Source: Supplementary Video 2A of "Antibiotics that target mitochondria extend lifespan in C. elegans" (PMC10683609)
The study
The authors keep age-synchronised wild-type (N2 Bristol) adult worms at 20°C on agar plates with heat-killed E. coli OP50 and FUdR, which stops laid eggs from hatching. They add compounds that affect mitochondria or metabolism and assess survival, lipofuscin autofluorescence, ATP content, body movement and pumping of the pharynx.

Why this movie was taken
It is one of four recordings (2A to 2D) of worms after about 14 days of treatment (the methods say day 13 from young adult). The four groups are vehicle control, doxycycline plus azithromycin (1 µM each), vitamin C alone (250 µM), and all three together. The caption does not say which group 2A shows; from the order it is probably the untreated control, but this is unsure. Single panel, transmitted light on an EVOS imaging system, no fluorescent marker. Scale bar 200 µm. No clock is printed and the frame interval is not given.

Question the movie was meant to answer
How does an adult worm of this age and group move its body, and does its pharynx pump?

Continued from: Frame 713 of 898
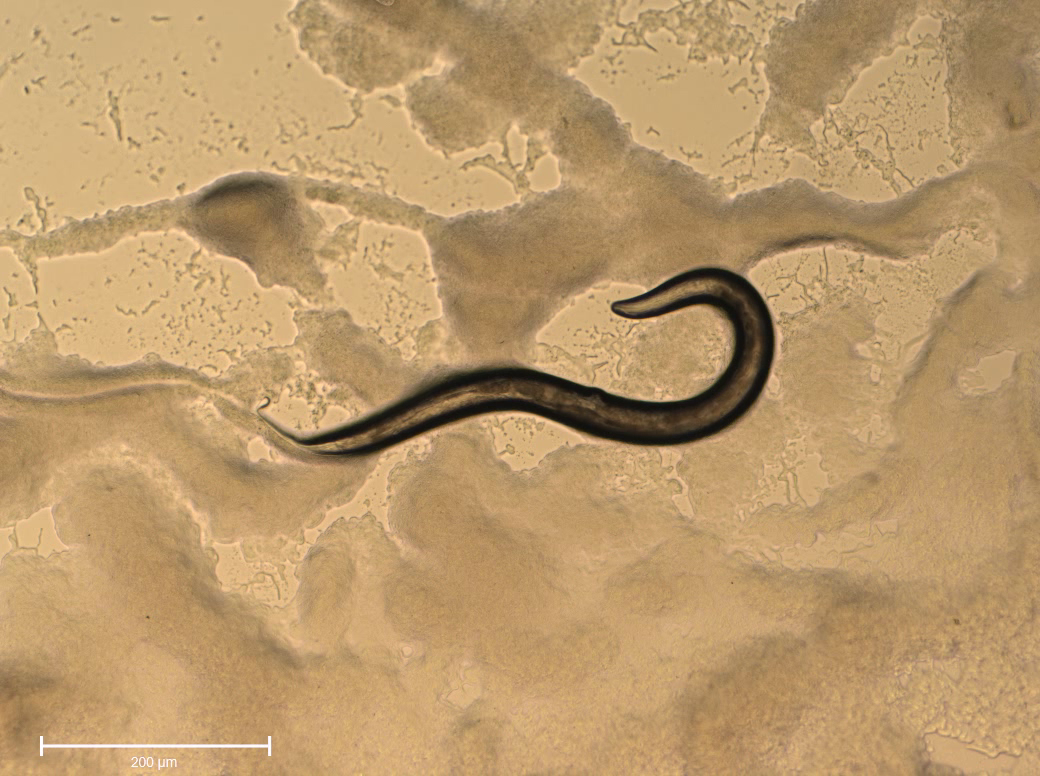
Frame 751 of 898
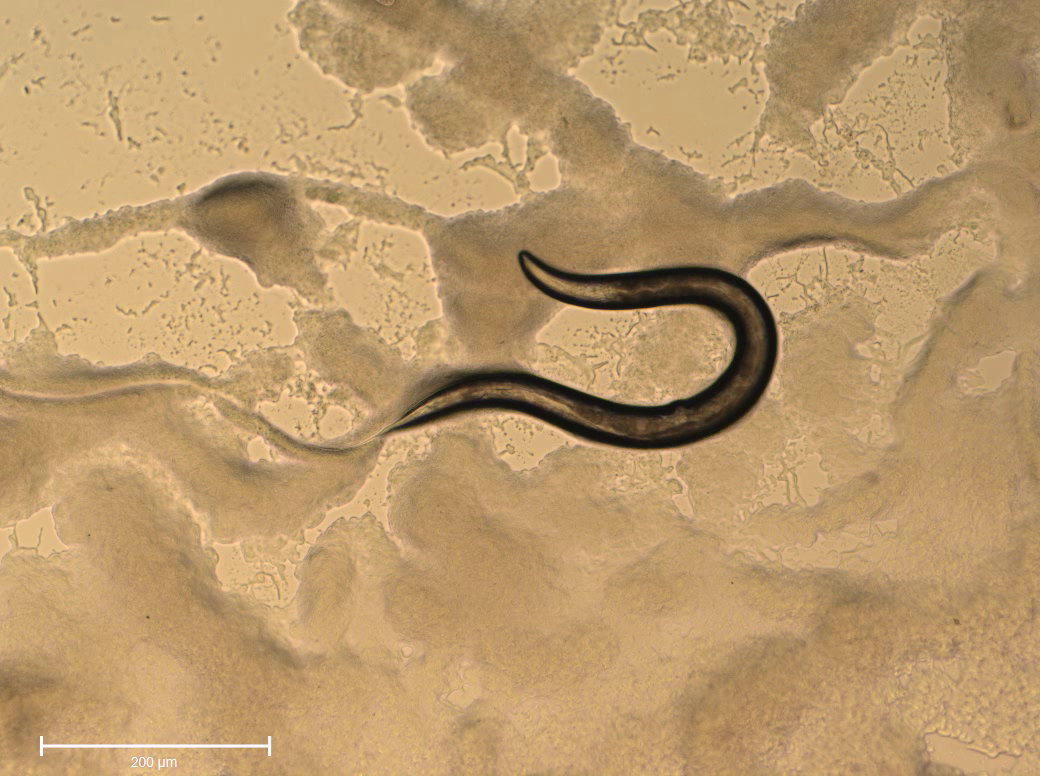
The worm completes its reorientation: the deep ventral bend becomes part of an ordinary forward wave, and the next, dorsal bend begins at the head. The presumed vulva gains about 85 µm at over 2 µm per frame, faster than any forward crawling before the turn, with a brief slowing midway, and the tail is drawn forward along its groove. The ventral curve stays nearly fixed in the food while the body threads through it, so a longer stretch of the front half now runs opposite to the rear. The vulva is reaching the inside of this curve, where local ventral muscles are probably shortening.

The head first straightens, then its tip curls progressively dorsally, mostly after the slowing. Head motor neurons have probably released ventral drive and are exciting the dorsal side, as alternating stretch feedback and SMD activity are thought to do in other worms.

The nose enters thick food without reversing, which weakens the idea that meeting a food edge is enough to trigger backing. The pharynx is pale and in view, but no pumping cycle is resolved.

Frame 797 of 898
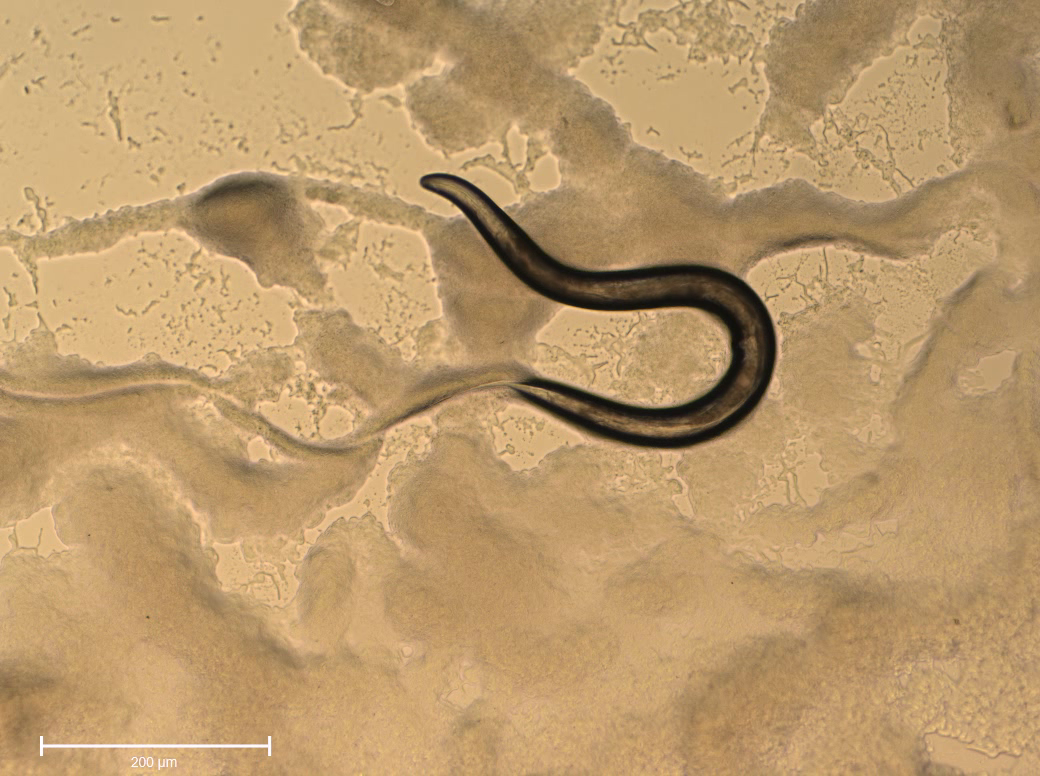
The worm keeps crawling forward and carries the dorsal head bend into its body as the next half-wave. The presumed vulva gains about 100 µm, holding the pace reached after the turn and quickening toward the end. The tail withdraws from the last dorsal bend and leaves an empty groove matching it, so even the sharp post-reversal turn costs little slip.

The dorsal bend stays in place in the food while the head extends almost straight beyond it, then late in the interval the nose tip flexes ventrally. Dorsal neck muscles are probably still shortened as head motor neurons hand drive back to the ventral side. This flick could start the next bend or be only a foraging movement.

The vulva now lies deep inside the ventral curve, as expected if the local ventral muscles have shortened. The nose crosses thick food and emerges into a sparse patch without backing, so leaving food does not reliably trigger reversal either. Pumping remains unresolved.

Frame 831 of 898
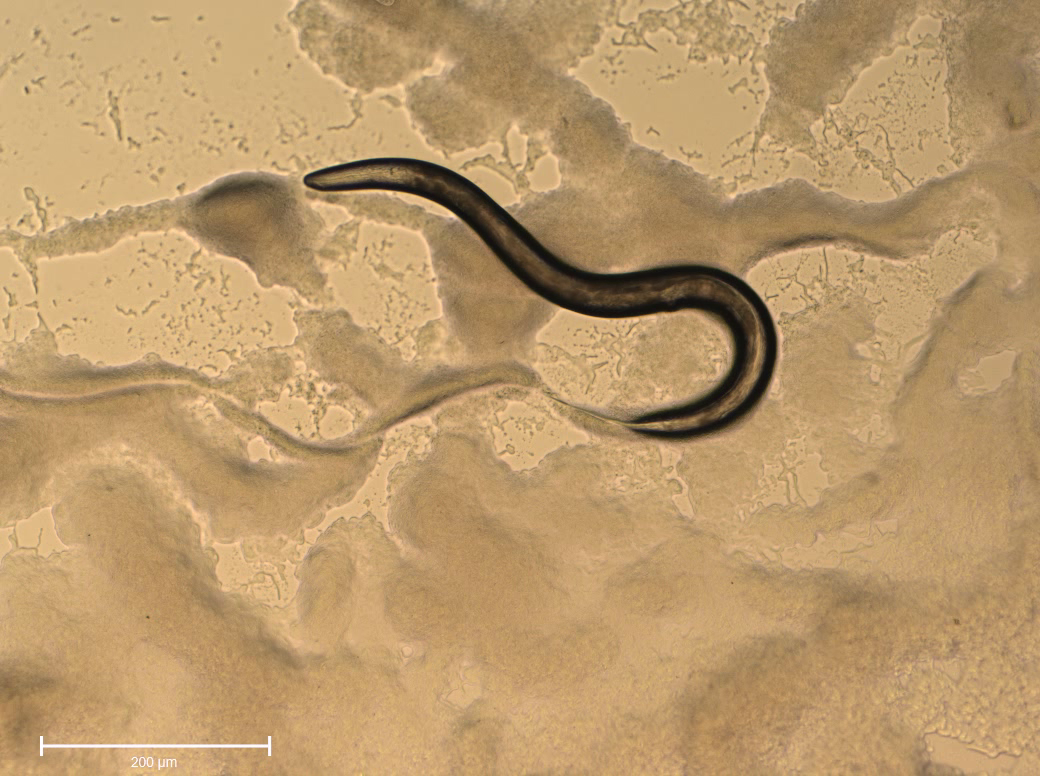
The worm keeps crawling forward and turns the small ventral flick of its nose into a new half-wave, settling the earlier doubt: the flick was the start of a bend, not just a foraging movement. The ventral curve stays close to the place in the food where it began and deepens as the head extends through it, so ventral neck muscles are probably now shortening. Front and tail each advance about 100 µm in fewer frames than the last advance took. At about 2.8 µm per frame this is the fastest crawling so far.

The presumed vulva slides out of the deep ventral curve toward the dorsal bend, so local ventral muscles are probably beginning to relax. The tail enters the deep curve and leaves an empty groove behind. Ventral, dorsal and ventral bends thus coexist in order, showing that this old worm recovers a full rhythm after a sharp turn.

The nose now reaches another food clump. Small dark marks in the pale pharyngeal region travel with the body, but pumping remains unresolved.

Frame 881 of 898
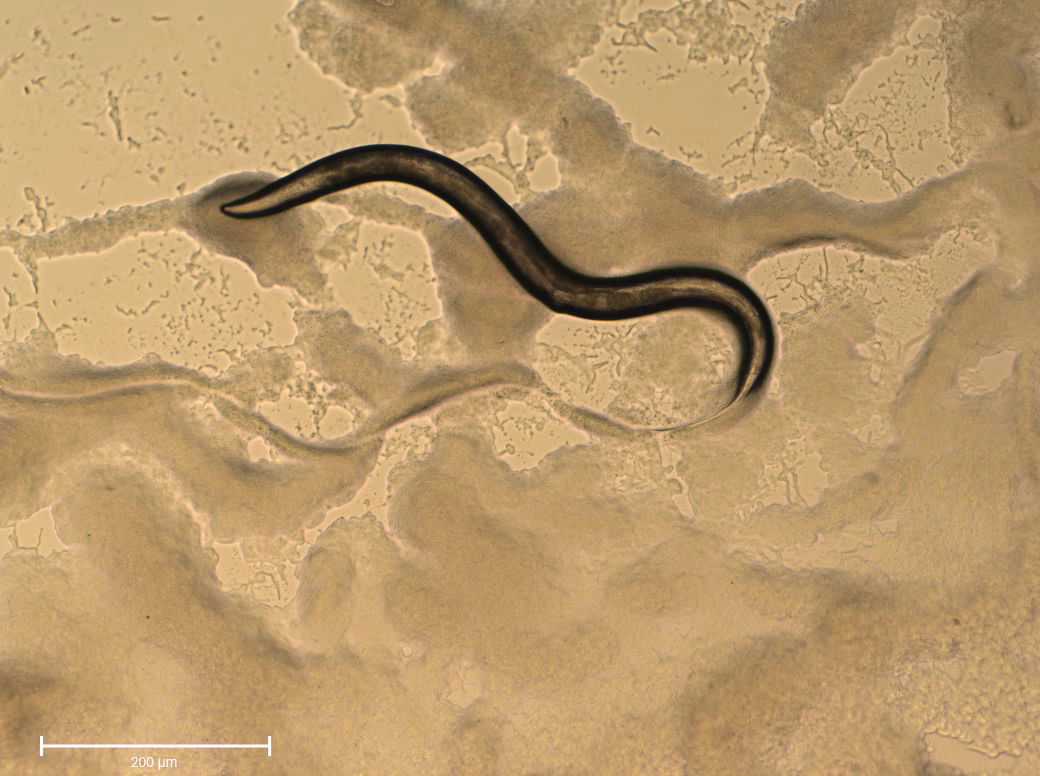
The worm keeps crawling forward into the food clump, and the ventral head bend becomes a full half-wave of the body. The presumed vulva gains about 90 µm, but its pace falls steadily from about 2.4 to 1.6 µm per frame as the front enters the clump, though it stays above the initial speed. Thicker food may resist the body, or sensing it may slow the motor circuit, as dopaminergic neurons do in other worms on bacteria; the movie cannot separate these. The nose gains less because the head curls ventrally as it enters the clump, then its tip straightens and flexes slightly dorsally. Head motor neurons have probably begun handing drive back to the dorsal side, though this could still be only a foraging flick.

The ventral bend deepens in the neck almost where it began. The vulva crosses to the outside of the dorsal bend, supporting the inference that local ventral muscles relax while dorsal partners shorten. The tail withdraws through the deep post-reversal curve, vacating its groove with little slip.

Thick food neither stops nor reverses the worm this time, so it is not a sufficient trigger. No pumping cycle is resolved, leaving feeding unknown.

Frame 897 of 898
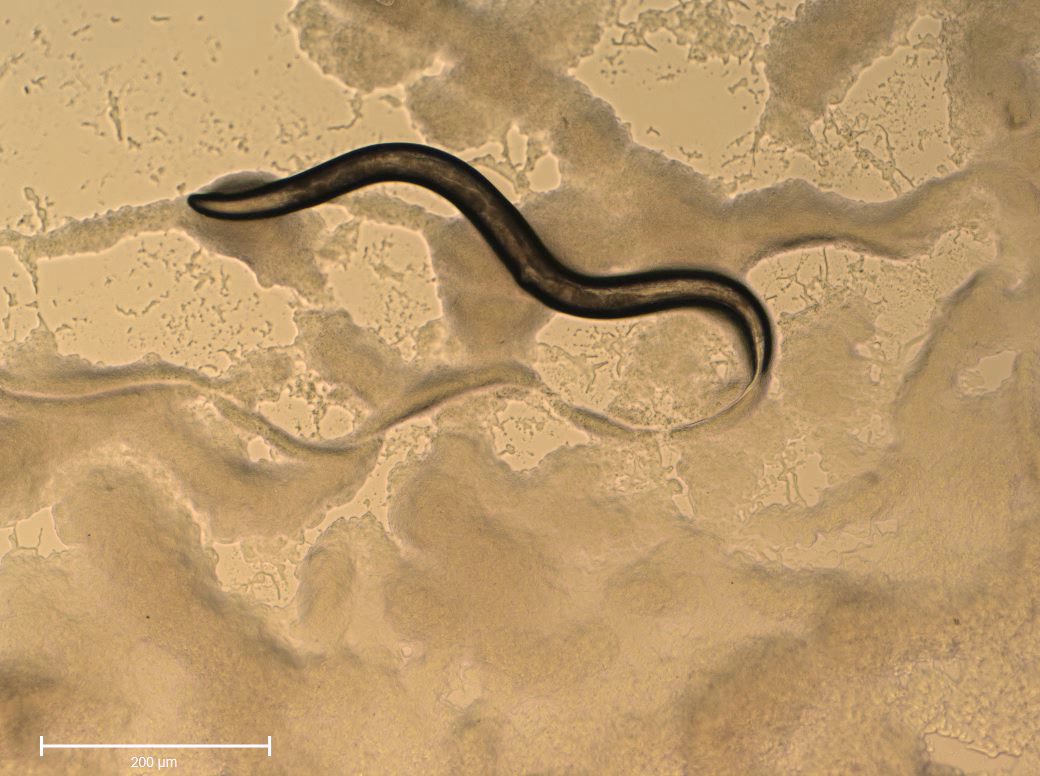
The worm is still crawling forward as the recording ends, and its head is swinging from the ventral bend toward the next dorsal one. The presumed vulva and the front of the body each advance a little over 20 µm, about 1.4 µm per frame, so inside the food clump the worm has slowed to roughly half its fastest pace without stopping. The slight dorsal flexion of the nose tip is held and spreads over the pale front of the head, which makes a new half-wave more likely than a foraging flick, though the movie stops before it reaches the neck. The vulva moves off the outside of the dorsal bend, so ventral muscles there are probably about to shorten again.

Overall, this old worm can crawl, reverse, turn sharply and recover its rhythm, so its body-wall neuromuscular system still works well. Pharyngeal pumping is never resolved, so feeding remains unknown rather than absent. One animal, with uncertain treatment and no known frame interval, cannot show a drug effect or an absolute speed.

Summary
The worm crawls by alternating contraction of dorsal and ventral body-wall muscle, driven by cholinergic excitation and probably opposing GABAergic inhibition. Head bends pass tailward as the body slides through its own curves with little slip, leaving a single groove in the food. Times are frame numbers because the interval is unknown.

The worm crawls forward and speeds up (1–125), then briefly drops to about a third of that pace near 160 as its head tests dorsal and ventral directions (125–215). It commits to a dorsal turn (215–275). It reverses from about 313 to 420, then resumes forward crawling with a shallow dorsal turn. A second, faster reversal begins near 527, weakens by 637 and ends near 670 in a deep ventral turn, already deep by 713. Forward crawling then continues to 897 with ventral and dorsal bends restored in sequence. It is fastest at 797–831 and slows by about half in a food clump. The switches probably pass control between AVB/B-type and AVA/A-type circuits, as known from other work; no neuron was observed here. The pharynx is a separate pump whose action was never resolved.

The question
The movie answers the question partly. Movement is clear: this worm crawls without visible prodding in both directions, passes coordinated bends along its whole body and turns sharply. Frames 1–313, 421–527 and 671–897 show forward crawling, 313–420 and 527–670 reversals, and 713 the deep turn. It travels much farther than the single worms in the three sister recordings (2B to 2D), two of which stay almost in place, but one worm per group and unknown frame intervals allow no drug comparison. Pumping is not answered. The pharyngeal region is pale and visible, but no bulb or grinder cycle is resolved, and entering food (881–897) does not prove feeding. Pumping may be present, slow or absent. The group is probably, not certainly, untreated control, and the stated age cannot be checked. Absolute speed is also unknown.

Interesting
1. The worm is small by its scale bar: about 630 µm long and 41 µm wide, whereas adults of this age usually exceed 1 mm. Fully stretched worms in other recordings of the study measure about 600–650 µm too, so this is not one stunted individual. Its pale front, probably the pharynx, takes only about 14% of body length, and the pharynx becomes relatively shorter as worms grow (growth slope about 0.43, PMC10661912), so its proportions look adult. A wrong scale bar is therefore a serious possibility; shared culture conditions could also keep the worms small. I am fairly sure of the measurement, not the cause. Recheck calibration with a stage micrometer, and compare with siblings on live food.

2. The longer reversal preceded the sharper turn. Backing about 100 µm led to a shallow dorsal turn, and about 160 µm, at nearly twice the peak speed, to a deep ventral one. In other worms, omega turns tend to follow long reversals (PMC3614513), so this coupling may survive ageing. Confidence is low, with two events. Track many aged worms and ablate RIV or SMDV.

3. Forward crawling sped up after the second turn, reaching about 2.8 µm per frame (797–831), nearly twice the best sustained earlier pace (about 1.5 at 67–125) and over three times the first interval. It then fell to about 1.4 inside the food clump (897). This suggests spare muscle capacity and perhaps slowing by food, though food texture or arousal could explain both. Confidence is high in the change, low in the cause. Test on uniform lawns with timed video and ATP measurements.

